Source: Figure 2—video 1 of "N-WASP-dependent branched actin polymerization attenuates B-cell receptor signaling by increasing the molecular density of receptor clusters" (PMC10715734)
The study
The authors place mouse splenic B cells on planar lipid bilayers carrying Fab' fragments that bind the B-cell receptor, mimicking antigen on a surface, and film the contact zone while actin regulators are inhibited or genetically removed.

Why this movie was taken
It compares F-actin in the contact zone of live cells under different perturbations. Cells express LifeAct-GFP, which labels F-actin. Top row (A, C): interference reflection microscopy (IRM), where the area touching the bilayer looks dark. Bottom row (B, D): LifeAct-GFP by TIRF, showing only actin close to the bilayer, in greyscale. Left three columns: wild-type cells with CK-689 (inactive control), or with the Arp2/3 inhibitor CK-666 (50 µM) added before or after maximal spreading. Right two columns: wild-type and WASP-knockout (WKO) cells. 37 °C, one image every 2 s, played at 20x; clock in min:sec, blank in the first frame and 05:00 in the last. Scale bar 2 µm.

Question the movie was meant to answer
How is F-actin arranged in the contact zone over time, and does this depend on Arp2/3 activity or on WASP?

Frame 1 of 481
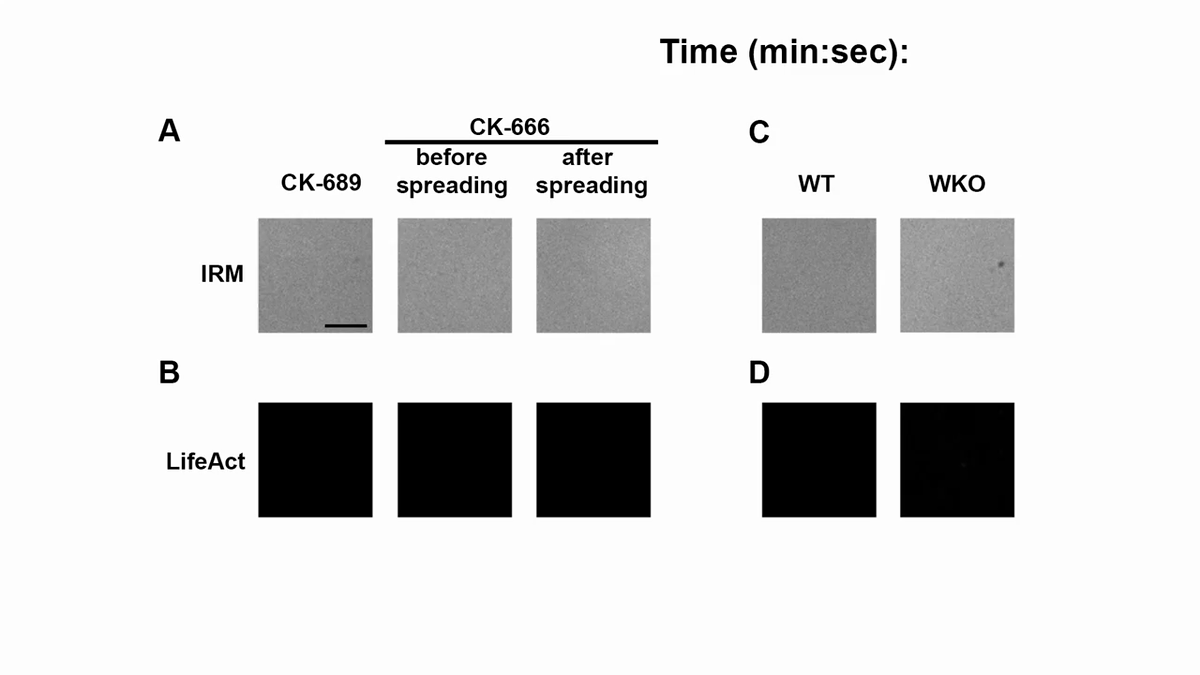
A B cell recognises surface-bound antigen through its B-cell receptors (BCRs). In earlier work, BCR engagement triggers kinase signalling that activates WASP-family proteins, which switch on the Arp2/3 complex to nucleate branched F-actin. Polymerisation against the membrane pushes the cell outward over the antigen, letting it engage more receptors; the contact later contracts, and receptor clusters gather toward its centre. Here Fab' on a fluid bilayer stands in for antigen. CK-666 blocks branch nucleation by Arp2/3, and adding it before or after maximal spreading should separate a need for Arp2/3 in building the contact from a need in maintaining or remodelling its actin. WASP loss removes one upstream activator, although the related N-WASP could partly compensate.

No B cell has yet formed an established contact in any condition. The IRM fields are nearly uniform, without the dark footprint of close adhesion, and LifeAct-GFP is essentially absent within TIRF range, so any cell above the bilayer keeps its cortical actin out of view. One small dark spot in the WKO IRM field could be a first protrusion touching down, but it has no clear LifeAct counterpart and may not be cellular. These fields are therefore a pre-contact baseline, including for the "after spreading" cell, which has yet to spread.

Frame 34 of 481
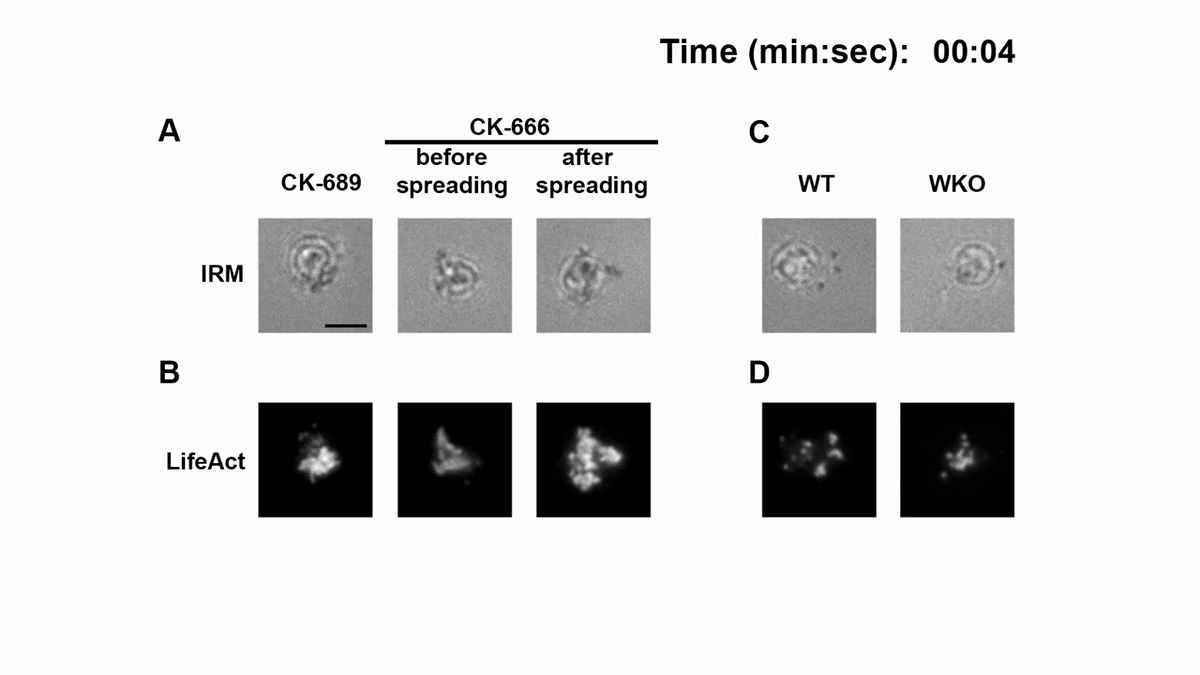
All five B cells have now landed and are making their first patchy contacts with the Fab' bilayer. Concentric IRM interference rings appear before appreciable LifeAct signal, as expected when a rounded cell hovers just above the bilayer. F-actin then enters TIRF range as separate puncta, probably the tips of microvilli or small protrusions. By 00:04 the puncta have brightened and partly merged, and small dark adhesion patches break up the rings, most clearly in the left three cells. BCR-triggered polymerisation probably contributes, but existing cortex moving closer would also raise the signal.

The CK-666-pretreated cell still brings F-actin to the contact, as a wedge-shaped patch, so initial touchdown does not need full Arp2/3 activity. The "after spreading" cell, presumably still uninhibited, has the broadest actin. WT and WKO cells both show scattered foci, so WASP is not needed to start contact. The WKO field's dark spot stayed put before and during landing, so it is probably not a protrusion.

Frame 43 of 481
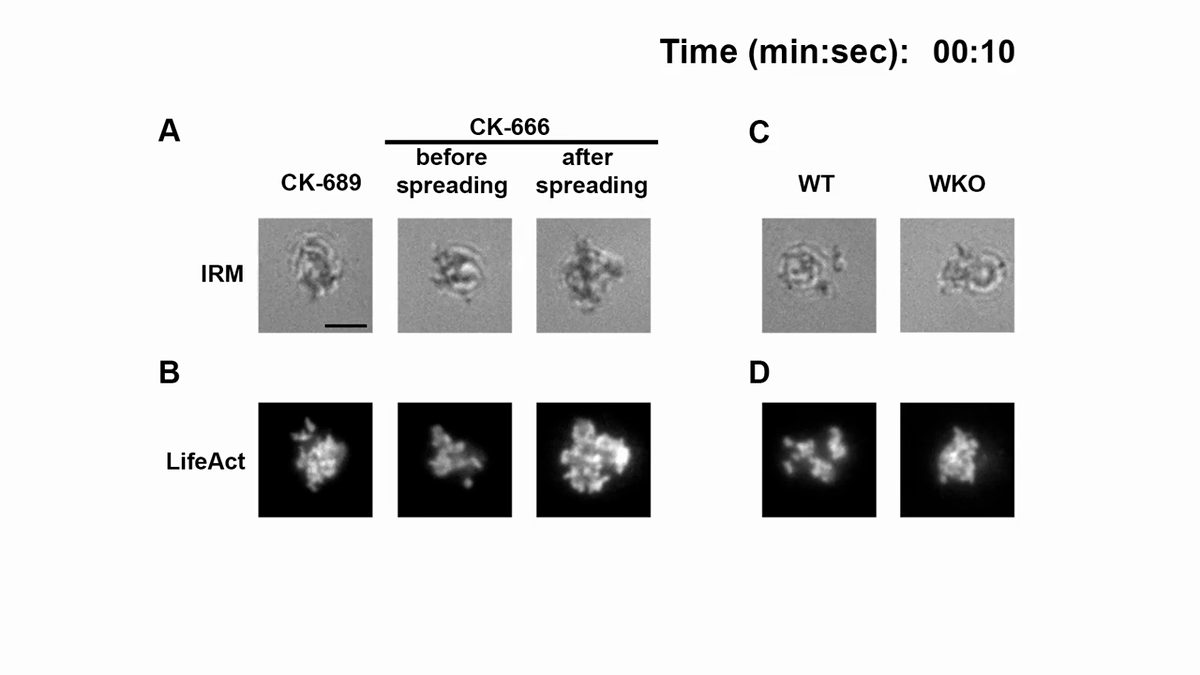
The B cells are turning isolated touchdown points into continuous adhesion: F-actin foci enlarge and merge over these six seconds. In the WT cell this is clearest, as puncta thicken into islands. The strongest lie beside the ringed cell body and match new dark IRM patches, so protrusions have adhered while the body still hovers. Each adhered patch probably engages more BCRs and promotes local polymerisation, though binding could also simply pull existing cortex into TIRF range.

The CK-689 cell and the still presumably uninhibited "after spreading" cell extend irregular, lobed actin outward, each gaining about 80% in LifeAct area, and the latter has spread furthest. The CK-666-pretreated cell gains least, a little over half again: its wedge becomes a lobed patch plus one separate focus, without losing brightness. That fits Arp2/3 supplying part of the expansion that follows touchdown, but one cell and unequal landing times leave this tentative.

The WKO cell's foci fuse into a compact patch, again offset from its ringed body. WASP is therefore dispensable for this early growth, perhaps through N-WASP.

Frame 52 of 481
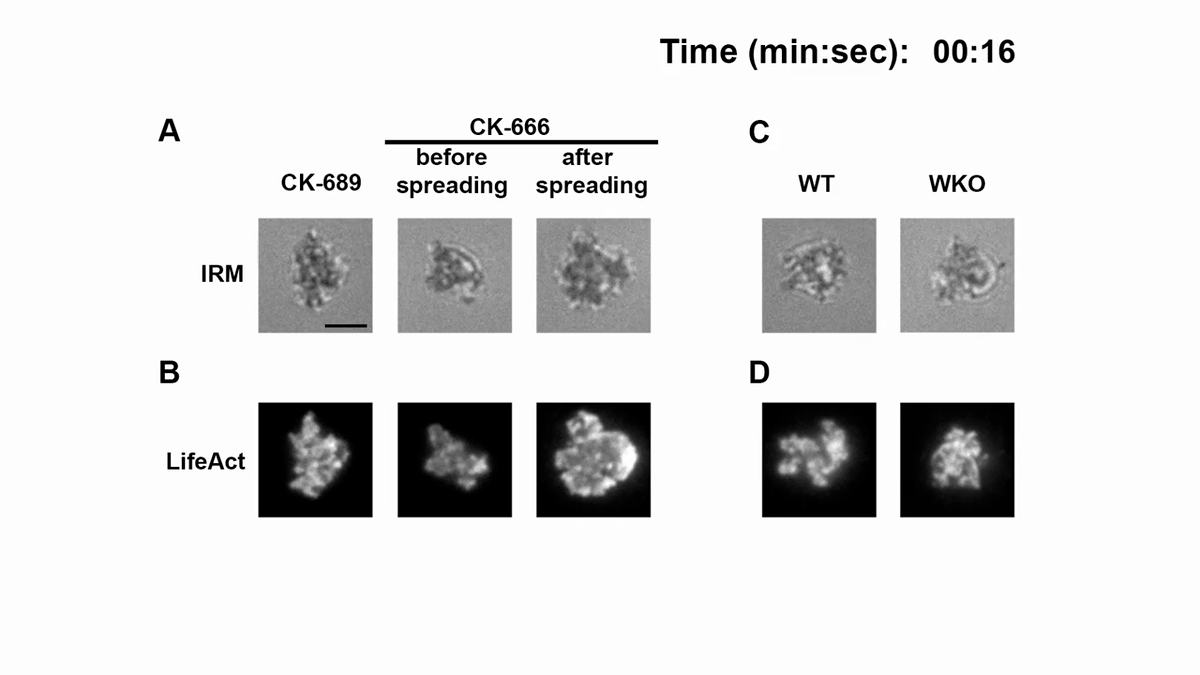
The best-spread B cell is now switching from touchdown patches to a lamellipodium-like edge. In the "after spreading" cell, presumably still uninhibited, F-actin concentrates along the rim, with a bright crescent on one flank and dimmer actin inside. A small lobe hollows into its own ring, while IRM darkens into nearly continuous adhesion. Such rims are expected where branched actin polymerises just behind the advancing membrane. Disassembly or lifting of interior actin could add to the contrast.

The CK-689 cell replaces its interference rings with a broad dark footprint and extends lobes, but has no continuous rim yet. The WT cell's islands join into a horseshoe as its rings break up, so the hovering body is settling between adhered patches.

The CK-666-pretreated cell keeps growing, by about a third, but from the smallest base, and it stays dim with rings persisting on one side. It lags rather than stops, so Arp2/3 probably speeds expansion without being its only source. The WKO cell's patch becomes more granular and gains about 40%, much like WT, while part of its body still hovers. WASP loss therefore has no clear effect on the spreading rate at this stage.

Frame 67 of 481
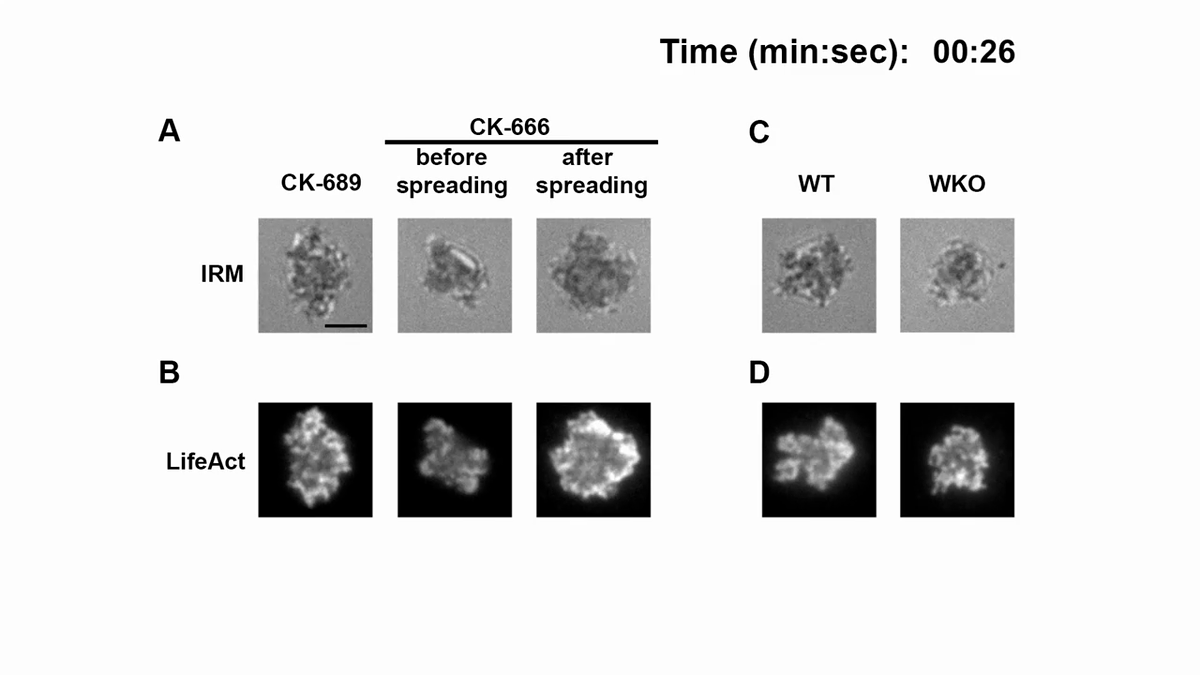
The spreading B cells are consolidating separate lobes into one contact bounded by peripheral F-actin. In the "after spreading" cell, presumably still uninhibited, the side lobe merges with the main contact, and the rim now follows most of an almost round outline around dimmer interior actin, while IRM darkens nearly throughout. Polymerisation behind the membrane probably closes the gaps between lobes. The CK-689 cell follows: it widens, its edge brightens and its interior dims, so peripheral enrichment also develops in the inactive control.

The WT cell's horseshoe fills in as the hovering body settles, though deep clefts still separate its lobes. The WKO cell's body also comes down, its arc-shaped fringe giving way to patchy adhesion, with short actin projections but only modest outward gain. Settling therefore does not need WASP.

The CK-666-pretreated cell remains the dimmest and smallest, without a strong rim, and a bright IRM band persists on one flank. It still widens by about 30% as its adhered area darkens, so expansion and adhesion both continue, slowly. The WKO cell is only about 10% larger, so this lag cannot yet be credited to Arp2/3 inhibition alone.

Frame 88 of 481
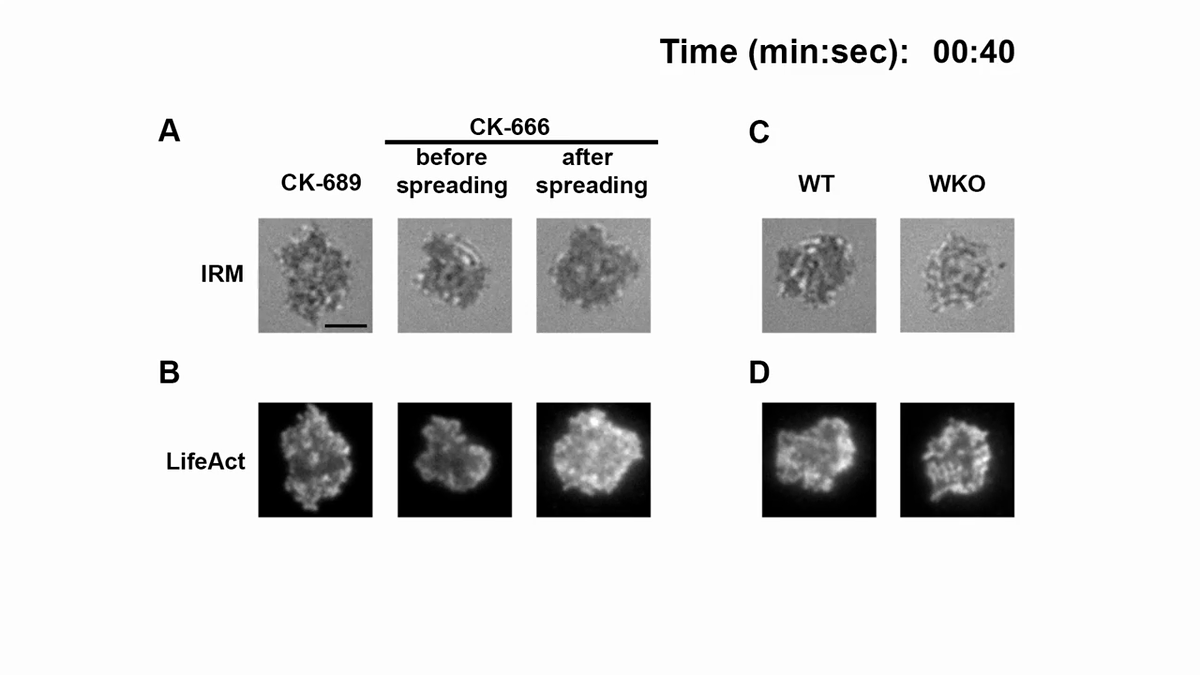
The B cells are moving from pushing outward to reorganising the contact interior. In the "after spreading" cell, one flank keeps advancing behind a bright F-actin rim until about 00:34. Within the next few seconds the rim fades and interior foci stand out, while IRM stays dark, so adhesion outlasts the rim. Spreading may be ending naturally with new actin nucleated inside, or CK-666 may already be acting; the movie does not mark its addition. The CK-689 cell is a step behind: a few interior foci appear, but its F-actin is still biased to the margin and a dim band crosses its middle. Foci arising without the inhibitor favour a normal transition.

The WT cell closes its clefts into a rounder contact, though bright IRM streaks show membrane still unevenly apposed. The WKO cell widens by about 30%, with short, ridge-like actin around a dim centre over a lacework of close contacts. Relative to its background, its footprint is nearly as dark overall as the WT one, so its adhesion is patchy rather than clearly weaker.

The CK-666-pretreated cell slowly fills between its lobes and narrows its bright IRM band. Its actin stays dim and smooth, with few foci, but a thin rim now borders the broad lobe, so edge actin forms despite CK-666.

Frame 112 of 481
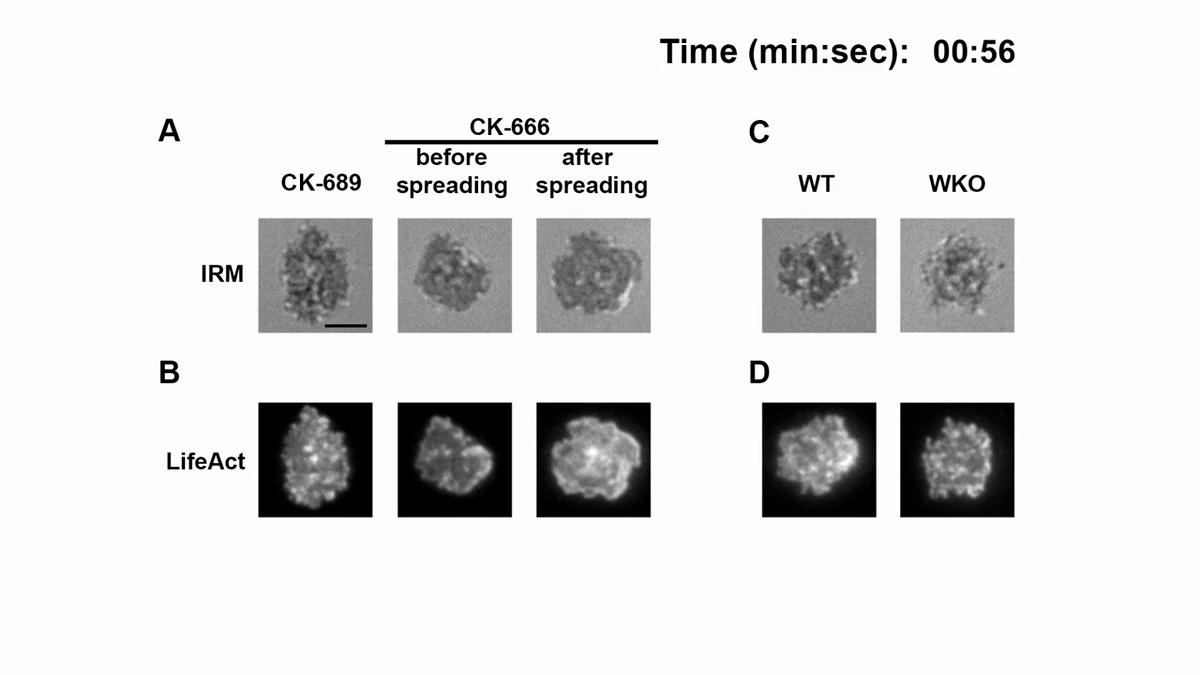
The "after spreading" B cell is probably meeting CK-666 now. Its LifeAct image abruptly defocuses at 00:42 and recovers over the next several seconds, as if drug addition disturbed the stage. If so, its earlier interior foci preceded inhibition. As focus returns, the cell has fewer separate foci, a central F-actin concentration and thin, curved actin bands near its margin. This fits foci disassembling without Arp2/3 nucleation while existing or formin-built filaments persist; in other primary B cells, CK-666 replaced actin foci with fibres (PMC6917489). Residual blur may still hide some foci. The footprint stays broad, but a bright IRM crescent grows along one flank, probably membrane lifting or ruffling.

The CK-689 cell now moves its actin balance inward: its dim middle fills with foci and the marginal bias disappears, at nearly constant area. This is the shift the inhibited cell fails to make. The WT cell also rounds up and gains foci as its IRM streaks break up. The CK-666-pretreated cell fills its cleft, yet its interior stays dim beside one brighter edge. The WKO cell's ridges give way to scattered foci while its patchy footprint darkens, so foci can form and adhesion can tighten without WASP.

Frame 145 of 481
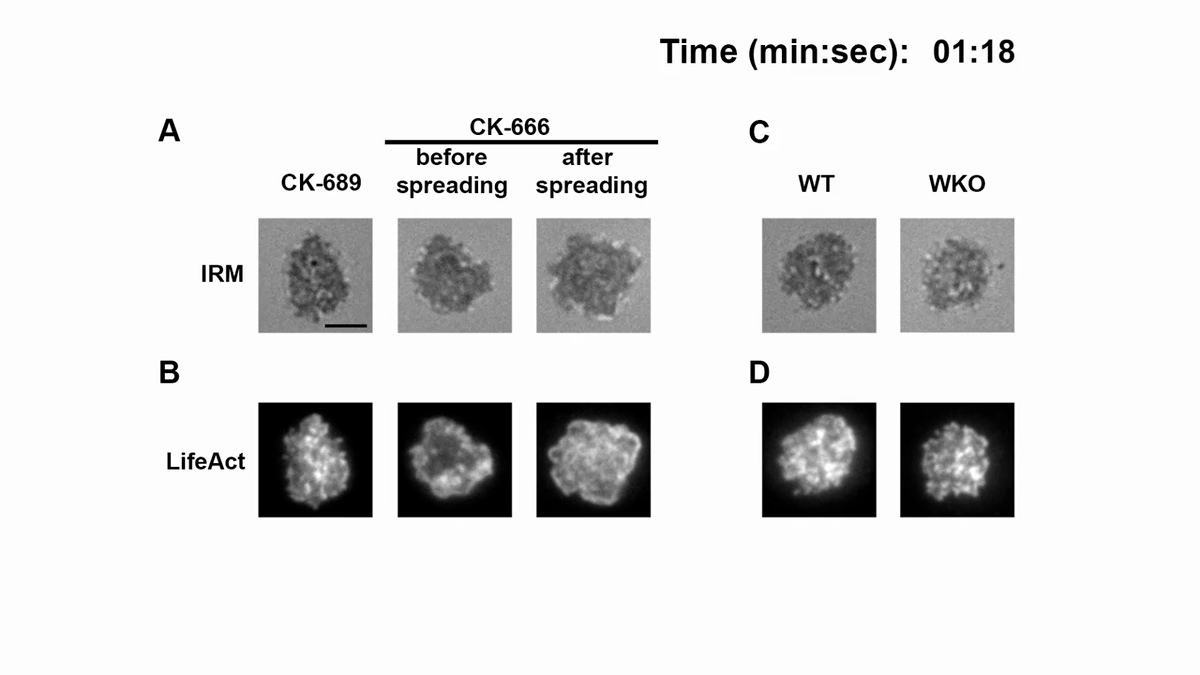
The B cells are diverging in interior actin. In the CK-689 cell, the contact narrows slightly while bright F-actin foci crowd toward its middle, suggesting early contraction. Arp2/3 nucleation probably keeps supplying these foci, and inward flow or myosin pulling could gather them. The WT cell's foci also brighten and partly merge, with little clear loss of area.

Both CK-666 cells instead hold or widen their contacts. The pretreated cell surrounds a dim interior with a nearly continuous F-actin rim, leaving only a few coarse patches on one side. That weakens my view that Arp2/3 builds the edge: formin-nucleated filaments or residual Arp2/3 activity could sustain a slower rim. In the "after spreading" cell, the central concentration disperses into a mesh of fine, curved bands inside a sharp rim. Its bright IRM crescent disappears by 01:02, so that lifting was transient.

The WKO cell retains many foci in a compact contact, more like WT than CK-666, perhaps through N-WASP.

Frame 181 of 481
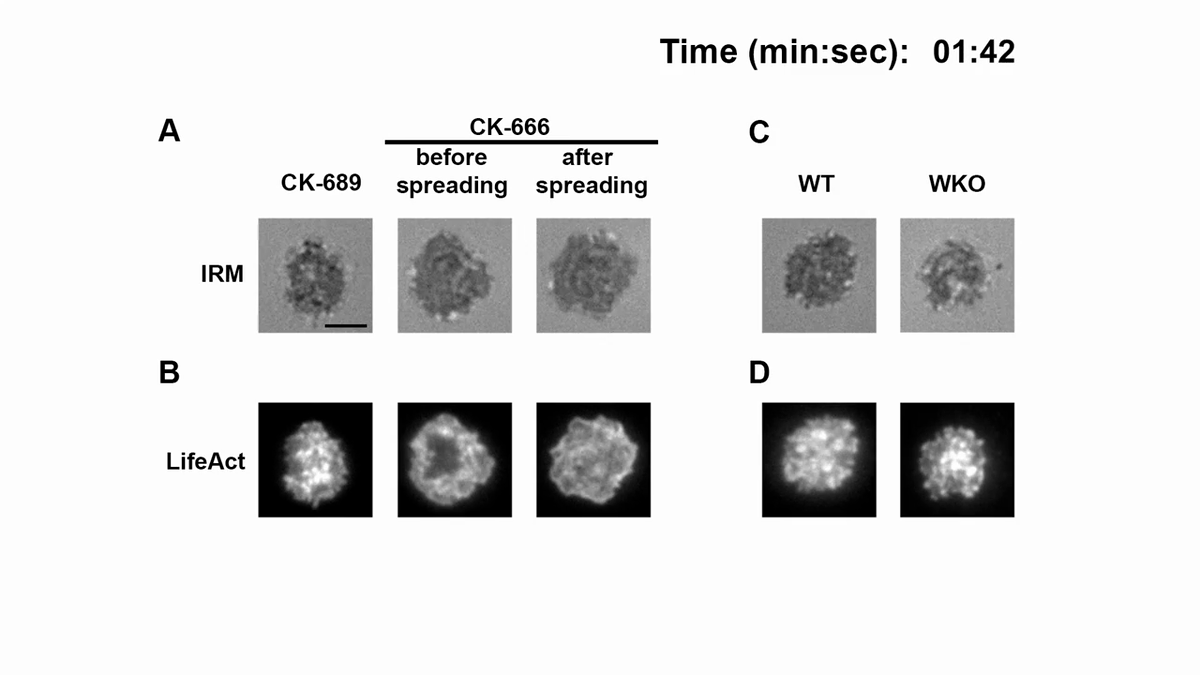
The B cells are separating into those that contract and those that stay spread. The CK-689 cell draws in its margin slowly while F-actin foci crowd into a bright central cluster. Foci built by Arp2/3 may give myosin a network to pull on, though myosin is not labelled here. The WT cell lags: its foci brighten, then soften by 01:42, with little loss of area.

The CK-666-pretreated cell still creeps outward, gaining about a fifth and catching up with the other CK-666 cell, and thickens its rim into a broad, granular belt around an off-centre, actin-poor hole. IRM stays dark across most of that hole, so the membrane remains adhered and actin itself is missing. Without branching, actin built nearer the edge apparently does not populate the middle. The "after spreading" cell smooths from an angular to a rounder outline but keeps its rim and interior mesh, with no foci gathering at its centre.

The WKO cell concentrates foci centrally while its area barely changes. A pale IRM notch opens beneath one side, but the rest of the footprint keeps darkening, so membrane lifts locally rather than adhesion loosening overall. WASP loss therefore spares the gathering of foci here.

